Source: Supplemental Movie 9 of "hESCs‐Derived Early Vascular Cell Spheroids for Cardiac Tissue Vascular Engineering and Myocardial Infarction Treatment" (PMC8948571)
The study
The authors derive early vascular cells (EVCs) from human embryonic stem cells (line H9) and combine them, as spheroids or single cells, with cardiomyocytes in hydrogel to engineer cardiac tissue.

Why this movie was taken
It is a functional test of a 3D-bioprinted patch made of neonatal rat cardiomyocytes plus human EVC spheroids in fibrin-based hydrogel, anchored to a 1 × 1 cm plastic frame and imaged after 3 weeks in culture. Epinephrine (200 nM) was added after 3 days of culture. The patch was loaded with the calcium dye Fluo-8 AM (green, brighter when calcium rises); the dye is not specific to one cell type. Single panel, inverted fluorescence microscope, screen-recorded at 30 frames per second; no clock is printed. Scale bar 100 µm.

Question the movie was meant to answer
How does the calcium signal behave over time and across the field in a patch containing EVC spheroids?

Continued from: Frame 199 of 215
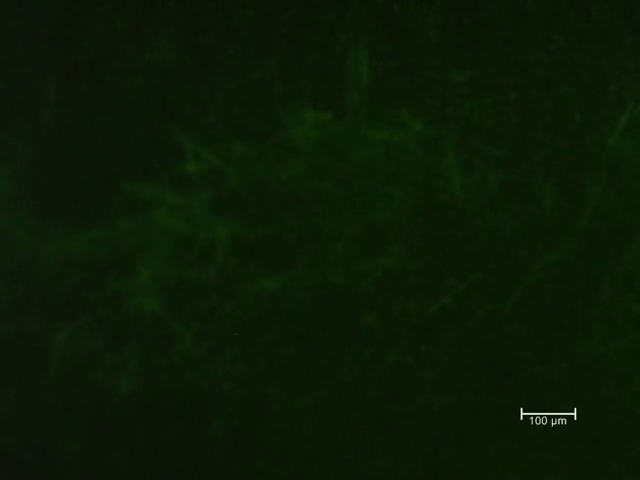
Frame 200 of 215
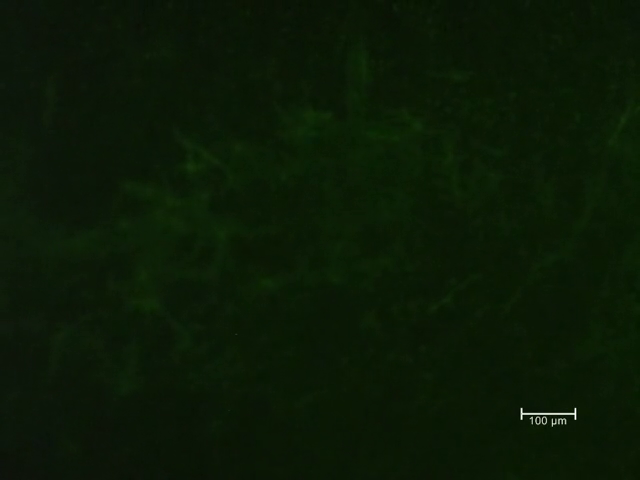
The muscle is still in the clearance phase of its fourth beat, and one frame (about 33 ms) adds only a small step. Fluo-8 drops slightly through the meshwork far from the edge cell and in the band of cells below the centre, in keeping with SERCA and the sodium-calcium exchanger continuing to lower cytosolic calcium. Fine texture changes across the whole field at once, probably a video compression refresh, so this step gives no clearance rate and does not show that the slower meshwork has begun to catch up.

The forked cell in that meshwork keeps its outline and looks slightly crisper. Less haze from calcium-loaded cells above and below it could do this, but so could the refresh, so it is not evidence of new release. No cell fires early, and the forked cell keeps its position and length, so shortening remains undetected.

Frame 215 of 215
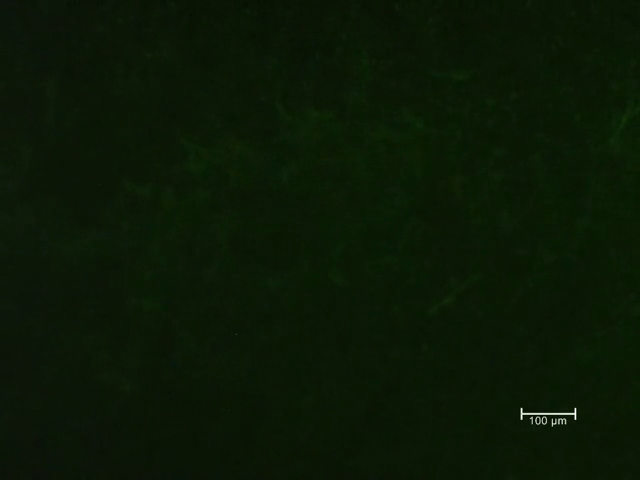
The muscle has nearly finished clearing calcium from its fourth beat, about 0.9 s after onset, and the slower regions have caught up. Fluo-8 falls through the meshwork far from the edge cell and the strand above the centre. Much of the loss comes in a two-frame step about 0.2 s into this interval, which also dims the steadily glowing edge cell, so a video compression refresh probably exaggerates it and the shape of this beat's decay is uncertain. The forked cell dims with its neighbours and remains just traceable, so its crisper outline in the last note was not new release.

The slide of the tissue peaks early in this interval and largely reverses by the end, again with a twitch-like course. Together with slow drift, the field ends roughly 15 µm from where it began.

The recording ends before a fifth beat. Over about 7 s, this field fired four network-wide transients at 1.6-1.7 s intervals, with similar recruitment and recovery orders. That supports slow, fairly regular, coupled activity, probably through gap junctions. Local shortening was not separated from being pulled, and no spheroid was identifiable, so this movie alone cannot show what the EVCs contribute.

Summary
The field behaves as slowly self-paced, probably coupled heart muscle. A pacemaking site, not located here, probably starts an action potential that spreads through gap junctions; calcium entry triggers store release in each cardiomyocyte, and SERCA and the sodium-calcium exchanger then clear it. At real-time playback, the tissue rested for about 1.2 s, then fired four network-wide transients, beginning near 1.2, 2.8, 4.5 and 6.2 s. Intervals were about 1.6-1.7 s, or 35-38 beats per minute. Fluo-8 rose first in deeper branches and strands near the edge cell, then about 70-100 ms later in the outlying meshwork. Half of the rise was lost by about 0.55 s after onset, and a faint tail lasted more than 1 s. The central area dimmed early each time, and the far meshwork late. Calcium returned near baseline after three beats and was almost there when recording ended at about 7.2 s. No cell visibly flashed between beats. The whole field also slid briefly, by about 3-7 µm, five times: after the first and fourth upstrokes, and late in each diastole between beats. These movements did not follow every local transient.

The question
The movie answers the question partly. Over time, calcium rises and falls in repeated, fairly regular transients (onsets near frames 38, 85, 136 and 187), separated by diastole (frames 76-84, 131 and 176). Across the field, a connected network responds nearly together, with small, repeatable delays (frames 42, 91, 142 and 189-191) and uneven recovery (frames 49, 96-104, 149 and 199-215). This supports coupling but does not prove it, because a shared driver could look similar, and dark gaps could be gel or non-firing cells. The movie cannot show what EVC spheroids contribute: none is identifiable and Fluo-8 is not cell-specific. The companion cardiomyocyte-only movie also shows network-wide transients, at more variable intervals of roughly 1.4, 2.0 and 2.4 s if its playback rate is the same. One field and three intervals per patch are too few to credit the spheroids with a steadier rhythm.

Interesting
First, the outlying meshwork repeatedly lagged by about 70-100 ms across several hundred micrometres, whereas neonatal rat tissue conducts at about 18-24 cm/s (PMC3596330) and would need only a few milliseconds. This could mean slow or winding conduction, or delayed calcium release. I am fairly sure of the order, but not of the speed, because the sampling is coarse. Fast voltage and calcium imaging together, with connexin-43 staining, would separate these.

Second, the tissue moved when local calcium was low (peaks near frames 79, 125 and 178), and in the first and fourth beats the meshwork was pulled further than the edge cell (peaks near frames 52 and 204). Muscle outside the field, contracting partly out of step, is a plausible cause; stage or medium movement is another. The cardiomyocyte-only movie shows similar slides, so they are not specific to spheroids. I am confident of the movement, not of its cause. Imaging the whole patch, with a fixed reference mark on the frame, would settle it.

Third, each transient filled roughly two thirds of the cycle or more, despite earlier epinephrine. Immature stores, weak SERCA activity, low temperature or dye buffering could explain this. I am moderately sure of the long tail, though compression refreshes cut into the second and fourth decays and the playback rate is assumed. Imaging at 37 °C with a lower-affinity dye, stepped pacing, and SERCA or exchanger inhibitors would test it.

Fourth, the edge cell and short deeper strand glowed between beats (frames 76, 176 and 215) and brightened only slightly during them, perhaps from haze of neighbouring cells. They may be heavily loaded cardiomyocytes or non-beating cells, possibly human. The glow is clear; its identity is a guess. Human-specific, endothelial and troponin staining of the same field would identify them.

